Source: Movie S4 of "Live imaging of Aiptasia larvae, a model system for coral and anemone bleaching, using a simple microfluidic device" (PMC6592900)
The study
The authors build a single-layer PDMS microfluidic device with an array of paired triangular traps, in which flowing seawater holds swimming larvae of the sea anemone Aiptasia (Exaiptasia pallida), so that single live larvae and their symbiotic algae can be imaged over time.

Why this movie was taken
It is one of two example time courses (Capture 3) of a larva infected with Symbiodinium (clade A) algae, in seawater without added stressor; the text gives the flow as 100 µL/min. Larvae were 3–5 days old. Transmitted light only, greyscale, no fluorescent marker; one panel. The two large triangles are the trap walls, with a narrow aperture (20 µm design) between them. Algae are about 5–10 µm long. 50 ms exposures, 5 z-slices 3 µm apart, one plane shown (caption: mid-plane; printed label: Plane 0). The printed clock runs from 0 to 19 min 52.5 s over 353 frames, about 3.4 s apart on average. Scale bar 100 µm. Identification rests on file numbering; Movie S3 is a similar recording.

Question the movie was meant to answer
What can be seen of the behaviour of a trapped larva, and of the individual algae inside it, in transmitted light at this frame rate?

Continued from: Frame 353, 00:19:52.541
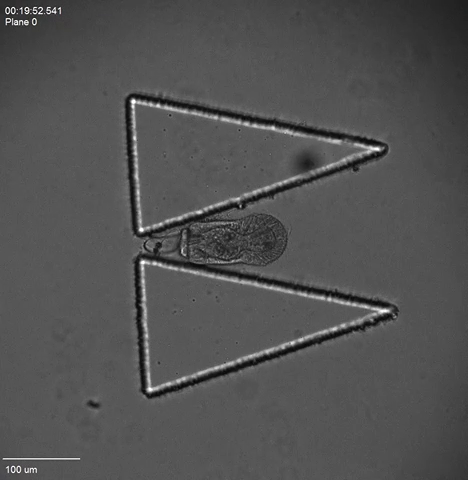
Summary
The system is a trapped Aiptasia planula: a soft two-layered body whose ciliated ectoderm normally provides thrust and rotation, with probable endosymbiotic algae in the endoderm. The flow presumably held it at the gap while it kept moving. It began as an ovoid about 100 µm long, briefly became a wedge (0:23), rounded up (0:42), then lengthened in steps to about 130 µm by 6:14 and about 135–140 µm by 12:28. Its probable oral end retreated about 25–30 µm overall, as ciliary thrust against flow would do, though changing flow could contribute.

Its rotation about the long axis changed character. At first it barely turned (0:57–1:20) or rocked back and forth, reversing near 2:45, between 5:00 and 5:58, near 7:35 and near 8:30, with pauses at 5:05–5:42 and 7:02–7:33. From about 10:10 it turned steadily one way, at 34–38 s per turn, slowing to about 48–50 s near 16:00, recovering to 38 s and slowing again by the end. A waist formed by 9:32, probably circumferential contraction with some bending. The dark, alga-sized bodies moved with the turning as recognisable groups, as algae held in endoderm would. None was seen leaving, and the same groups recurred from 4:35 to 19:29. The larva remained intact and active to 19:52.

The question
Largely answered for behaviour, partly for algae. A held larva stays active: it elongates, forms a waist, and rotates, first rocking in both directions and then spinning steadily. Frames 1.4 s apart (5:42–7:24 and 13:06–14:48) show every stage of a turn, so the period is real and not an effect of sparse sampling. Three groups of alga-sized bodies can be followed continuously for about 45 s (6:15–7:00), across reversals (4:07–8:59) and from turn to turn afterwards. Most single bodies are sharp for only part of each turn, because they leave focus. Transmitted light in one plane cannot confirm that they are algae, show whether each sits inside a cell, or exclude brief expulsion between frames. Single ciliary beats are unresolved.

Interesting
The larva switched from rocking to steady one-way rotation as its body became longer and waisted. In Nematostella, longer larvae tend to swim faster in several swimming modes, and those swimming straight often show some constriction toward a tuft that points straight ahead (PMC13499137). The waist may therefore belong to a swimming posture rather than be a response to the trap. Confidence is moderate: a second untreated larva (Movie S3) already has a waist at its first frame, but it was trapped too. Free-swimming controls, muscle relaxants such as magnesium chloride and membrane-labelled z-stacks would test this.

The larva holds its probable aboral pole upstream, with a tuft that is bent and carried round once per turn, but also straightens to about 45 µm (2:17, 12:28, 16:23). I am confident it is an apical tuft, which Aiptasia larvae carry at this pole (PMC4726165). Whether straightening is active, or serves flow sensing, is a guess. High-speed imaging while flow is stopped or reversed would help.

A membrane-like body with two alga-sized inclusions stayed fixed in the aperture throughout, facing the probable mouth, with faint strands spanning the widening gap from about 1:30. It could be mucus or cellular material expelled with algae before recording, or unrelated debris. In a DCMU-treated larva (Movie S6), expelled algae do pass through the mouth into the aperture. Confidence is low. Chlorophyll fluorescence, a mucus-binding lectin and recording from loading onward would help.

